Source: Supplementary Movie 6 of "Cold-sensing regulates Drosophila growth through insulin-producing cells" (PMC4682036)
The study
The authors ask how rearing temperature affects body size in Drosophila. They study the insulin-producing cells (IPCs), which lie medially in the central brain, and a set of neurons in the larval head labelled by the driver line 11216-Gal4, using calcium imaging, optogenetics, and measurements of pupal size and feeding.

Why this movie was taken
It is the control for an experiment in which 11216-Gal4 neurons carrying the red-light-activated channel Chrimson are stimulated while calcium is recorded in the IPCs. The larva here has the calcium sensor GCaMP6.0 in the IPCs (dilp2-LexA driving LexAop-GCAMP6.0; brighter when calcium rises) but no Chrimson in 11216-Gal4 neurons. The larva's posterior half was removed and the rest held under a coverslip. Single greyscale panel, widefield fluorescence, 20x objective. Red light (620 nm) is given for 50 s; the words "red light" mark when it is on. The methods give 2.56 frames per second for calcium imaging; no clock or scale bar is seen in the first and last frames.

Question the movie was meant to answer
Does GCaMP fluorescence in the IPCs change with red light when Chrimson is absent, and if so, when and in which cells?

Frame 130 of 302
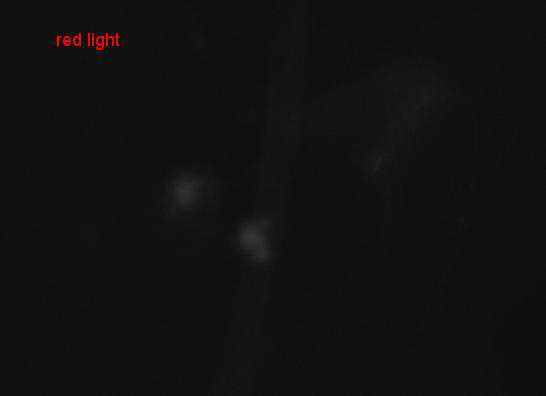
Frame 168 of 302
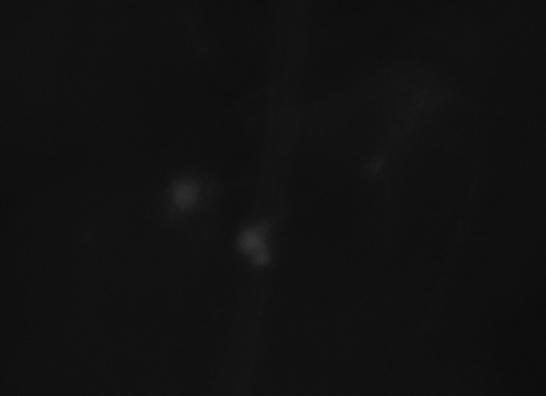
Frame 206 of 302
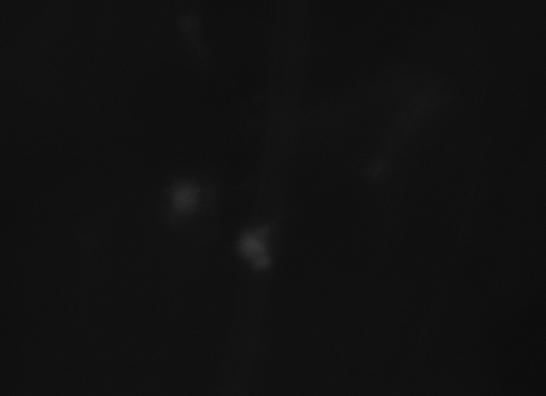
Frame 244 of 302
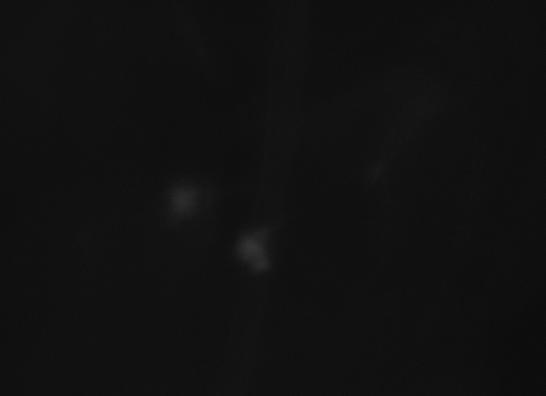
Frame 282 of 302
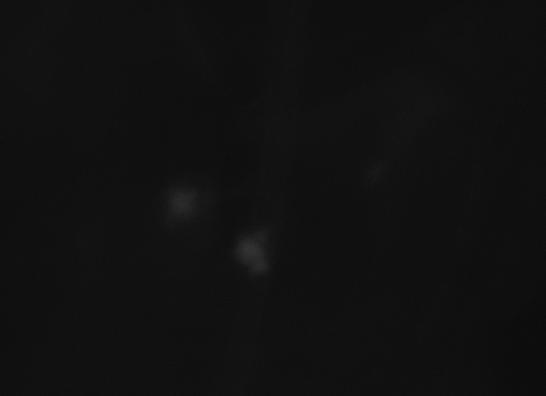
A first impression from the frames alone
A distant process-like spot lights up with the lobed cluster and fades in place. The spot is seen from about frames 190 to 224 on a streak that is already faintly visible and stays afterwards. It rises within about 2 s, at the same time as the lobed cluster, and falls over 15-20 s. This fits a calcium rise in an IPC terminal or swelling better than drift through focus, because the streak remains without the spot. Larval IPCs are known to project to the corpora cardiaca and other targets, so the spot could report calcium at a release site. Relative to its surroundings it changes far more than the cluster does, so terminals might reveal IPC activity that pooled cell bodies almost hide. The frames do not trace the streak to a cell.

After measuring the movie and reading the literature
A distant spot flashes with insulin-producing cells
In a fly larva's head, a small spot far from the insulin-producing cell bodies flashed once while one group of those cells brightened slightly, and three similar flashes in a second larva began with cell-body brightening, so the spots are probably parts of those cells' nerve fibres, although none could be traced.

No marker, volume or traced path exists in these movies, so the identity of the spot is inferred. What is seen is as follows.

In the control larva without Chrimson, about 20 s after red light ends, one small round spot flashes far from both insulin-producing cell (IPC) clusters. Against local background it rises from 1.7 to 8.4 display units between frames 187 and 192 and returns to baseline by about 240. It sits on a streak present before and after. A small movement comes just before it, but 10 other, larger motion steps bring no such change; no frames repeat and control regions do not step. This looks like a GCaMP transient, although its fall is closer to linear than exponential.

The lobed cluster rises by only about 4%, yet this is its only positive step in the recording. Onset fits give 187 for the spot and 186 (182-189) for the cluster. The cluster climbs more slowly. The round cluster does not take part.

Movie 5, with the same reporter plus Chrimson, supplies the repeat. All three clear distal onsets match cell bodies: 103-104 with the left cluster at 103; 133 with a second region of that cluster at 134; 178-179 with the right cluster at 177-179. The converse fails: the left cluster's largest onset, 116, has no new punctum, and later right-cluster onsets have only weak partners. A given distal spot may belong to only some cells, but that is untested. I noticed the match after looking. In Movie 1, two puncta nearer the clusters rise with the cold response, somewhat earlier by half-rise.

The best reading is that these are distal parts of IPC processes. IPCs project to the ring gland and aorta, but this spot lies well lateral to the midline tube, so a release site is the weaker part of the claim. Another cell with stray reporter expression is the main rival. That the spot changes more than the cluster holds in display units and ratio, but not as calcium: its baseline is near the compression floor and the cluster pools several cells.

The paper plots only the two cell-body groups (Fig. 4e,f, Supplementary Fig. 18). The nearest opened paper, PMC8177888, gives the anatomy and integrated IPC activity; PMC5055474 gives evoked larval IPC calcium. Neither showed, in the passages read, a distal flash in time. Neurite calcium accompanying somatic calcium is expected, so this is a modest new case: a 'no response' control holds an event that cell-body averages nearly hide. A membrane marker with volumetric imaging would decide it.

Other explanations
1. A non-IPC cell with stray dilp2-LexA or leaky LexAop expression (peripheral neuron, imaginal disc, muscle, haemocyte): about 20%. For: lateral position, round soma-like blur, single event, cluster onsets without puncta. Against: 1 of 1 onset in Movie 6 and 3 of 3 in Movie 5 coincide with IPC cell bodies. Untested: expression of dilp2-LexA outside the brain is not shown in the paper passages or supplement read.
2. Independent coincidence with a cluster change caused by movement or focus: about 5%. For: 4% rise, hinge overlapping a movement at 186. Against: none of 10 other uncontaminated motion steps gave a cluster rise above 0.08.
3. Drift or motion of the spot through focus: about 4%. Against: 10 other larger motion steps changed the spot by at most 0.8 (at frame 13, as the light starts); neighbours flat; streak in place.
4. Red light or camera artefact: about 1%. The light label had ended about 50 frames before.

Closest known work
PMC8177888 (opened by passages), nearest: EM of larval neurons projecting to the ring gland and aorta, including 14 IPCs, and weak IPC activation by CO2 with CaMPARI. Same: the anatomy that makes distant IPC neurites expected. Left as new: a time-resolved calcium flash at a distal spot together with cell bodies.
PMC5055474 (opened by passages): third-instar larval IPC GCaMP3 with leucine. Same: IPC calcium in larvae. Differs: evoked IPC signal; no terminal, axon, spontaneous or oscillation result in the passages returned.
PMC11893105 (not opened; abstract opening): adult IPC activity under neuromodulation.
PMC11696257 (not opened; abstract opening): AKH-driven calcium waves in larval fat, another tissue.
Searches in checks found no distal IPC calcium flash, but cover only titles and abstracts of open PMC papers.

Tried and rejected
Drift or focus: 10 clean motion steps, no spot. Splicing or repeated frames: none. Whole-field change: control ROIs flat. Round-cluster link: not significant. Movie 5 step at 54-59 (214,112): motion of the autofluorescent bulb's edge. Differencing around the round cluster in Movie 6: bright/dark pair from registering on the other cluster. A distal lead in time: not supported by onset fits. Amplitude comparison as calcium: rejected, because the spot's baseline is near the compression floor and the cluster pools cells. Physical distances in Movie 6: not computed, no scale bar. A first motion script failed and was rerun. Not possible with these files: a marker test, tracing to a soma, or other control larvae (the paper's n=7 are not supplied).

